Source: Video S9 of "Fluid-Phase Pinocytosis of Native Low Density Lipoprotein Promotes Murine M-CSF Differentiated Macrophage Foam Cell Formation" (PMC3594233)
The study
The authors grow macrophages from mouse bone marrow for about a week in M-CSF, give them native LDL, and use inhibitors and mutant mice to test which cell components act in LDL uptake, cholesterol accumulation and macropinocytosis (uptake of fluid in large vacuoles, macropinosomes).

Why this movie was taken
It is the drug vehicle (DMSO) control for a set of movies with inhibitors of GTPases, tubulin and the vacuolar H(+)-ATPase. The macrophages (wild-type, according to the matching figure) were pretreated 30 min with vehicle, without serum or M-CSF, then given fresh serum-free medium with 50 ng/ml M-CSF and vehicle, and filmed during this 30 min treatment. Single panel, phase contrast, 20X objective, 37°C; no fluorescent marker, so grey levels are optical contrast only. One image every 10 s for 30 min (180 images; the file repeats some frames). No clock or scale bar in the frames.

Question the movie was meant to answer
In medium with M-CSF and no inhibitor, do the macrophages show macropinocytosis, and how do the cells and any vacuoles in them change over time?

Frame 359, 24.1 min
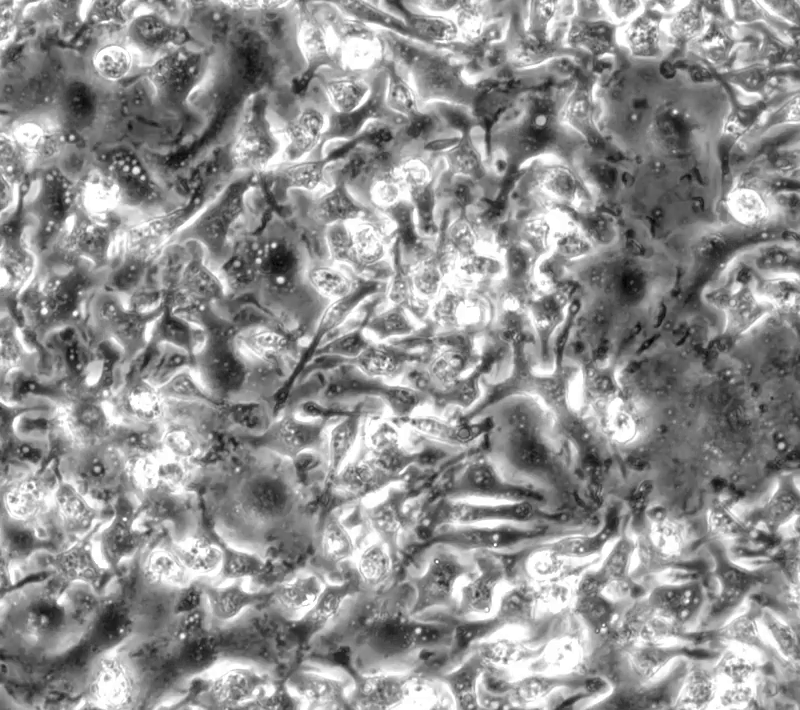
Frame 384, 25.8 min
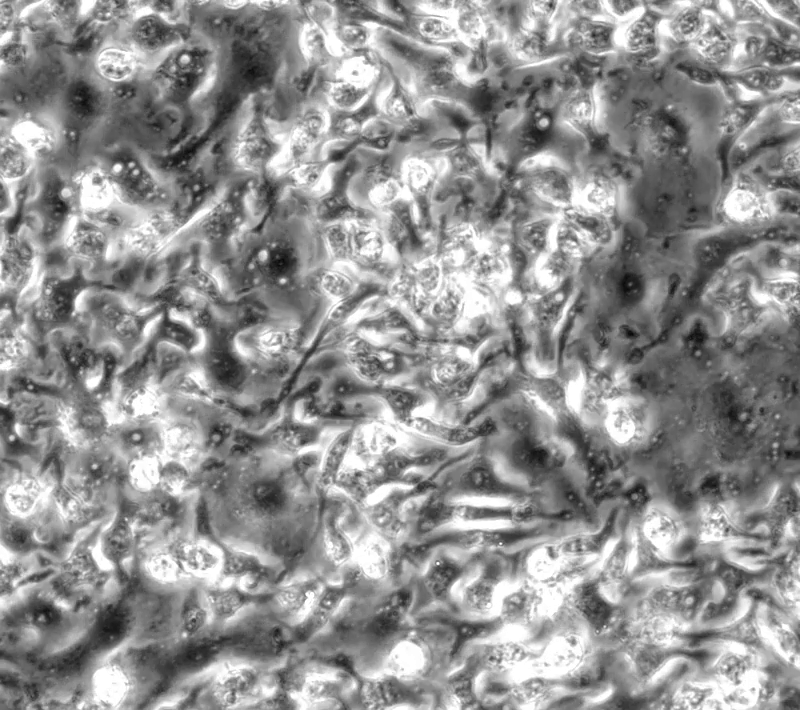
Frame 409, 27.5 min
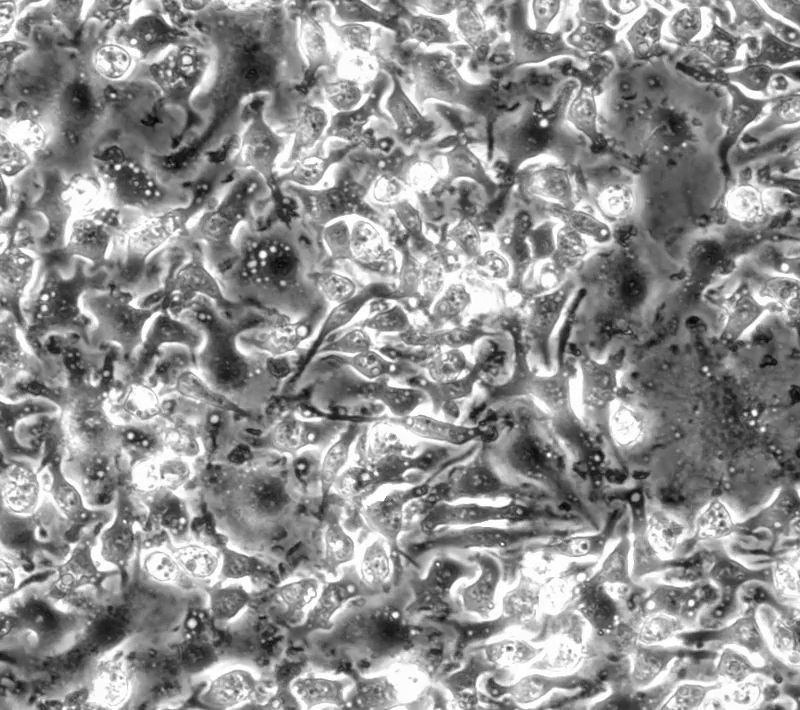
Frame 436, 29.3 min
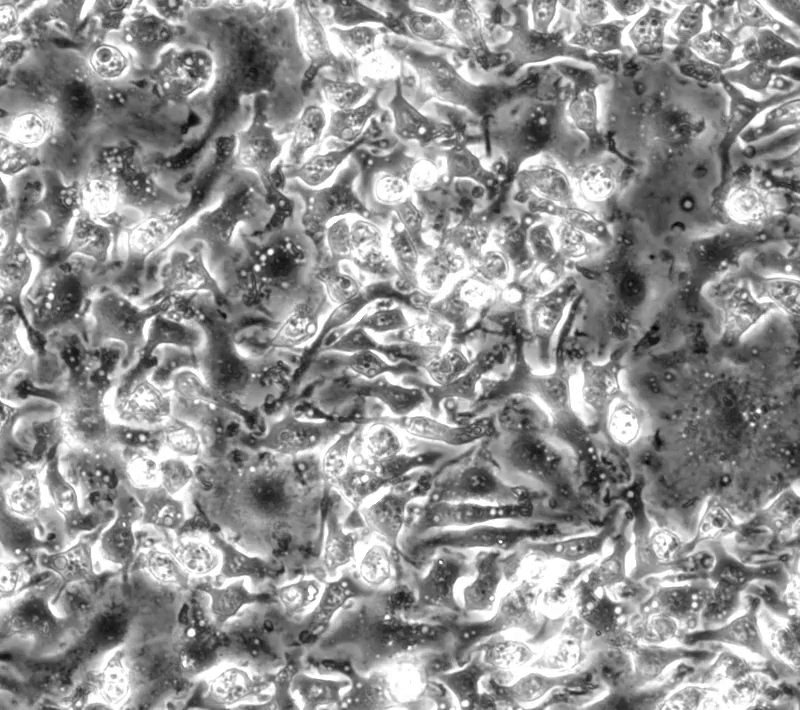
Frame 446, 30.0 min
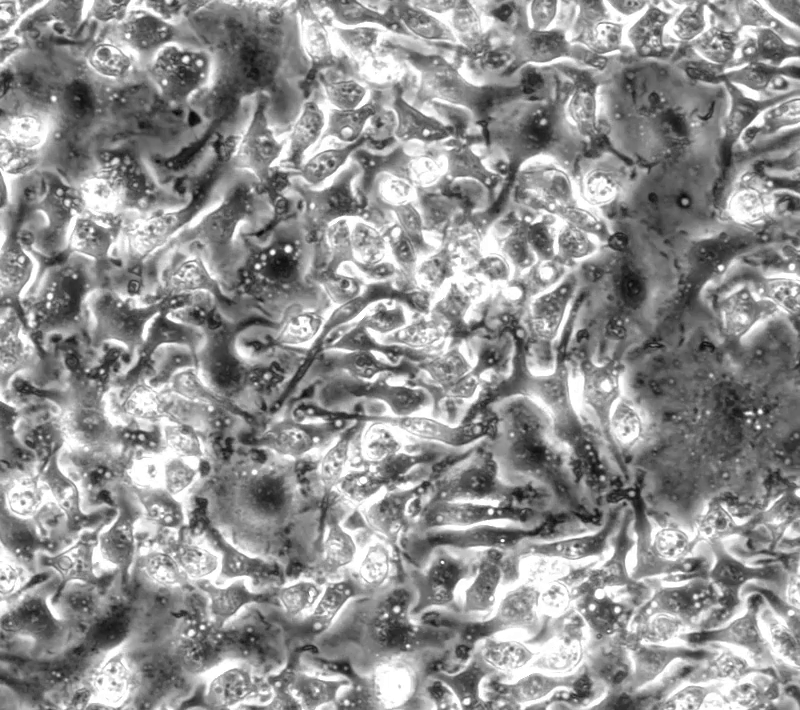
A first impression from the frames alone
A marginal crescent becomes a dark-rimmed ring that moves inward, while a second crescent fails. Notes and frames: a fold with a pale centre closes into a ring by 28.0 min, and the ring is seen as an isolated dark-rimmed body at 28.2, 29.1, 29.3 and 30.0 min. A second crescent near the same margin flattens by about 29.9 min and leaves no vacuole. Success and failure at the same edge, minutes apart, make a natural paired comparison. Inference: cup closure, rather than ruffling, may be the limiting step.

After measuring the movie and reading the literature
One membrane fold rounds up, another nearby fades
In one flat mouse macrophage, one dark membrane fold near the cell edge rounds up into a vacuole-like ring that drifts inward while a second fold nearby fades with no ring seen before the movie ends, which fits the success and failure of fluid uptake already described in these cells.

Two tests the claim needs come first. Sealing requires a fluid tracer or membrane marker, which this phase-contrast movie lacks. A closure rate requires folds to meet rings more often than chance. I ran that: in the upper-right flat cell 27 of 116 fold tracks met a ring early in the movie, but time-shifted rings give 23.9 on average and up to 32. So no closure rate can be claimed, and my earlier fraction (29 of 131) is withdrawn as evidence.

What remains is one ring and one fading crescent in one region of one movie, and both are there. After removing repeated frames there are 180 images at 10 s. A dark arc appears near the lower margin at 26.5-26.7 min, before the cited start and while the picture is out of focus. It looks ring-like at 27.0 min, widens irregularly, then rounds up. The dark rim covers 0.86 of the circumference at 28.0 min and all of it from 28.3 min to the end, as the core brightens and the body moves 21 px inward in two minutes. At about 0.44 um per pixel, read by eye from Fig. 7A, the core is about 3 um.

The second crescent grows to 51 px of dark area by 29.2 min and is gone by 29.8 min without a ring. Focus is steady and the neighbouring ring keeps its contrast. But the movie ends there, and one earlier fold shrank to a spot near which a small pale-centred vacuole was then seen. Failure is likely, about 65%, not shown. A third fold curled almost into a cup and faded too.

In that lower lobe, 57 fold tracks in focused images went with only one lasting ring found by the detector, though it misses small vacuoles. Vehicle movie S5 shows folds and rings together; with LY294002 (S8) folds remain and ring detections are few. These are single fields of different density and contrast.

The source paper describes ruffles fusing into macropinosomes and scores drugs as plus or minus; in what I viewed it follows no single fold. The biology is established: in M-CSF-stimulated bone-marrow macrophages, ruffle closure and cup closure are separate steps, LY294002 blocks only the second, and cups without a PIP3 spike disappear. Light-sheet work shows apparent macropinosomes collapsing when PI3K is inhibited.

Seen: shapes, timing, motion, fading. Inferred: that the ring sealed and the crescent failed. Untested: cause, and whether closure limits uptake. This is one more example of a known process.

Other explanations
1) Second crescent gave a small or delayed vacuole. For: the #64-69 sequence, 20X/0.3 NA, almost no movie left. Against: fades in place with no bright core. About 25%; does not affect the ring.

2) Second crescent was only a ruffle that never formed a cup. For: it stays an arc. Against: it does curve. About 10%; phase contrast cannot separate it from a failed cup.

3) Ring is a still-open circular ruffle. For: sealing not visible. Against: compact complete rim for 90 s, translation as one body. About 7%.

4) Focus artefact. For: refocus at #163. Against: both outcomes come later with steady focus. About 3%; it does blur the start time.

5) The folds belong to different or overlapping cells. About 20%; would weaken the pairing, not the events.

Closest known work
PMC4310286 (nearest; opened at matching passages): M-CSF-stimulated bone-marrow macrophages. Same: marginal ruffles become cup-shaped circular ruffles, close, and the macropinosome moves to the cell centre; cups lacking a PIP3 spike could not close and disappeared (citing Yoshida et al. 2009, not found in my search). Differs: higher-magnification ratiometric fluorescence with phase contrast. It already answers the reader's proposed PIP3 test. Left as new: nothing beyond one more example.

PMC8355319 (opened at passages): ruffles that seem to form a macropinosome fall back to the surface. Differs: lattice light sheet, failures under LY294002.

PMC4179697 (opened at passages): PI3K inhibitors block cup closure without affecting ruffling.

PMC8203412 (abstract only): some premacropinosomes close, others become tubules, after photo-activated Rac1 in RAW264 cells.

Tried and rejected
Fold-to-ring fraction (29 of 131, 3 of 30) as a closure rate: rejected, because the time-shift control gives nearly the same number early in the movie; steady vacuoles lie beside many folds, and tracks include steady dark margins. Values printed as 'A' in a check are y-coordinates and are not used. Two ring trackers locked on to the bright margin halo; replaced by the constrained fit in a check. A first census run printed nothing. Absolute-threshold ring counts depend on contrast; normalised counts quoted. Both show fewer rings in S8, but S8 also has fewer dark pixels (45,000-52,000 against 59,000-72,000 in S9) and lower focus contrast, so cell density and image quality may add to the gap. Ring counts fall in defocused S9 images (3-6 near #121-139).

